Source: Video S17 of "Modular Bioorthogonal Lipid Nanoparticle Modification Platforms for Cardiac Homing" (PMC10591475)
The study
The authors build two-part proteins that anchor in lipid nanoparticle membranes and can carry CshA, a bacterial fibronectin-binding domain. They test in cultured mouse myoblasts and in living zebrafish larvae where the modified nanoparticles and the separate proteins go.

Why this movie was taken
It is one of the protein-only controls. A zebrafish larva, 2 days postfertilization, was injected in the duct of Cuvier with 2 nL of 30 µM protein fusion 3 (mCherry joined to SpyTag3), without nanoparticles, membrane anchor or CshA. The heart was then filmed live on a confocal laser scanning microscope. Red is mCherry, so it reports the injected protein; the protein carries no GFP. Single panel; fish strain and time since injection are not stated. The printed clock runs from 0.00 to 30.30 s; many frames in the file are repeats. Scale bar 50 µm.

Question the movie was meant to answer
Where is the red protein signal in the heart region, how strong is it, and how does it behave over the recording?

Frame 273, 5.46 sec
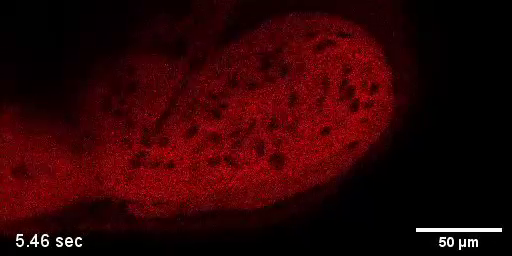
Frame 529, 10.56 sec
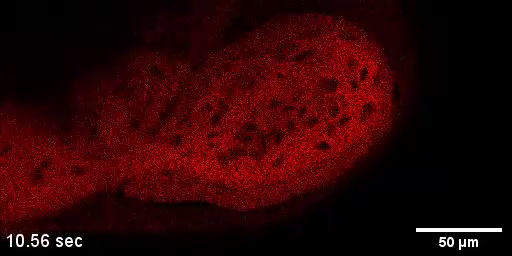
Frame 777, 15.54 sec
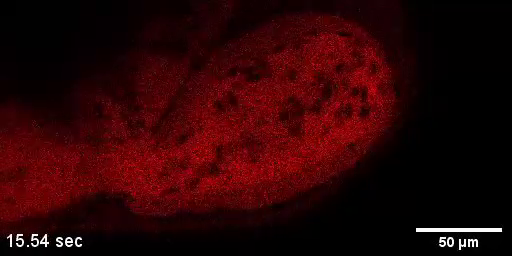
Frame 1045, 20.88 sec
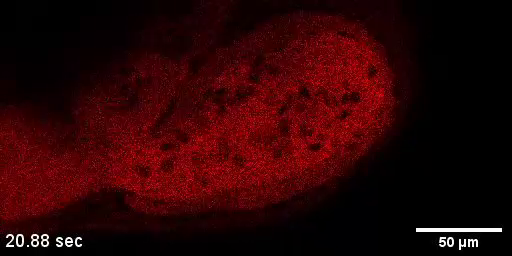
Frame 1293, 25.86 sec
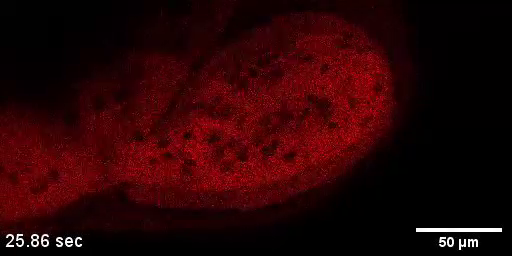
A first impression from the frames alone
A distinct half-bright, nearly cell-free layer lines the lower wall and may be protein inside cardiac jelly. Seen: during the pinch at 6.90, 11.28, 12.96, 19.92, 24.24 and 28.56 s the chamber shows two intensity levels. A bright lumen carrying blood-cell shadows sits beside a dimmer band several micrometres wide along the lower wall. At 6.90, 11.28 and 28.56 s the edge between them is fairly sharp and partly traced by a thin dark line. The band is also visible when the chamber is full, for example at 9.54, 22.50 and 25.86 s, and holds few or no moving shadows. Known: the embryonic heart has extracellular matrix (cardiac jelly) between endocardium and myocardium. Inference: the thin line could be endocardium and the dim band jelly reached by this small, roughly 30 kDa protein. That would put unbound control protein in the compartment where a fibronectin binder might act, so signal near the wall would not by itself prove binding. The notes instead read the band as blood space sloping out of focus, which remains a strong alternative; a cell-poor plasma layer is another.

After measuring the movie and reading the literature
Injected protein seems to fill heart's jelly layer
In zebrafish larvae given a red protein in the blood, a cell-free layer inside the heart wall also glows red and fades under the laser faster than the blood does, as if the protein had entered the soft jelly there and were only slowly replaced; the version made to stick to the heart shows the same pattern.

Not testable here: labelled endocardium, an uninjected fish at the same settings, a large second tracer, z-stacks and a spot bleach. What follows is a pattern plus an inference.

The early vertebrate heart is two sleeves, endocardium inside muscle, with a gel, the cardiac jelly, between them (PMC6463132). This control asked where free mCherry-SpyTag3 goes; the paper calls the result 'background'.

The first reader's band is real. Lumen and band are two plateaus, not a slope. The band held 0 cell shadows against 708 in a lumen strip, although 145 of 148 planted shadows were found in it; in the CshA-mCherry heart the count was 3 against 632. The band thickens from 10.5 um to 17-18 um as the chamber contracts, and at full contraction it makes up nearly the whole section. The lumen area nearly vanishes while band area changes little at a fixed threshold, or by 28% at a fading-corrected one. This resembles jelly as described: a filler, thickest at end-systole, that closes the lumen.

The strongest evidence is new. Over 30 s the band falls from 109 to 78 but the lumen only from 141 to 130. So 'half-bright' partly develops during filming: band/lumen starts at 0.77 and ends at 0.60. The outer edge stays equally sharp, so focus loss is unlikely. The same direction appears in 4 of 4 mCherry heart movies, weakly in S8 (0.85 to 0.79) and clearly in S5 (0.87 to 0.73) and S15 (0.79 to 0.61). Blood out of focus or plasma should be refreshed like the lumen. Bleaching of a slowly renewed store fits, but the cause was not tested.

One part of the first reading weakened. The dark line proposed as endocardium is no more than slightly commoner at the boundary than inside the band: 8.5% against 5.7% of columns, and 15.5% against 5.2% in S15. Better support, from one fish, is S8, where particles peak 10-11 um inside the outer edge with red beyond them.

For the paper's argument: it reads the brighter CshA-mCherry heart as fibronectin binding. With one fish each, both proteins show nearly the same band/lumen ratio, and Figure 6 shows protein 2 brighter in tail vessels too. Near-saturated lumen in S15 limits this. Wall signal alone does not show binding; it does not show absence of binding either.

The paper's text, Figure 6, Figure S27 and captions do not report the layer. Autofluorescence remains the main rival. Jelly mechanics are known; a blood-injected protein in zebrafish jelly was not found, by abstract-level search only.

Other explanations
1. Blood space sloping out of focus: about 8%. For: one plane, fast chamber, no consistent dark line. Against: plateau, 0 cells with 98% recovery of planted ones, fading unlike the lumen in 4 of 4 movies. 2. Cell-poor plasma layer: about 2%. Against: should be as bright as plasma, should not be 10-18 um thick, should be refreshed by flow. 3. Autofluorescence or uptake by wall cells or matrix: about 15%. For: no uninjected control; stationary autofluorescence would also fade. Against: homogeneous and up to 18 um thick; from S17 to S15 band and lumen rise together (109 to 184 and 141 to 232), although a gain change would do this too. 4. Glare from lumen into band: contributes but not alone, as the band loses 30 grey levels while the lumen loses 10. 5. Focus drift: unlikely (edge width).

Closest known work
Nearest: PMC6463132 (opened), review of cardiac jelly mechanics, mainly chick: jelly is thickest at end-systole and closes the lumen. Same: band thickening and lumen closure. Not there in the passages searched: 'tracer', 'permea', 'plasma', 'diffus' gave no match. PMC8752364 (opened): zebrafish at 26 hpf, space between labelled endocardium and myocardium measured live, hyaluronan marked with ssNcan-GFP. Same compartment, earlier stage, no tracer from blood. PMC8858672 (abstract only): dextran size cut-off in larval kidney; different organ. Left as new: a circulating protein's signal in the jelly at 2 days, fading apart from blood. Eight searches found no such report; they cover open titles and abstracts only.

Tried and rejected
First cell count gave equal densities (1.93 and 1.90 per 1000 um2), because the threshold mask put dim and collapsed lumen into 'band'; replaced by geometric strips with planted shadows. Dark line as endocardium: not supported as a regular feature. Strict conservation of jelly area: depends on threshold. Exponential fits (k 0.051 and 0.055 per s, extrapolated plateau about 63%) do not separate bleaching from exchange. 'Pericardial' box in a check missed the tissue; redone in a check (34.8 to 31.8, -9%, so the space outside fades less than the band). This outside glow is about 28-35 in S17 and about 0 in S15: unexplained. S17 chamber area falls 5-10% over time, partly expected as the fading band drops below a fixed threshold. No duplicate kept frames; saturation negligible in S17, lumen near ceiling in S15. S11 red equals blue, so no autofluorescence control. Atrium or ventricle not settled.

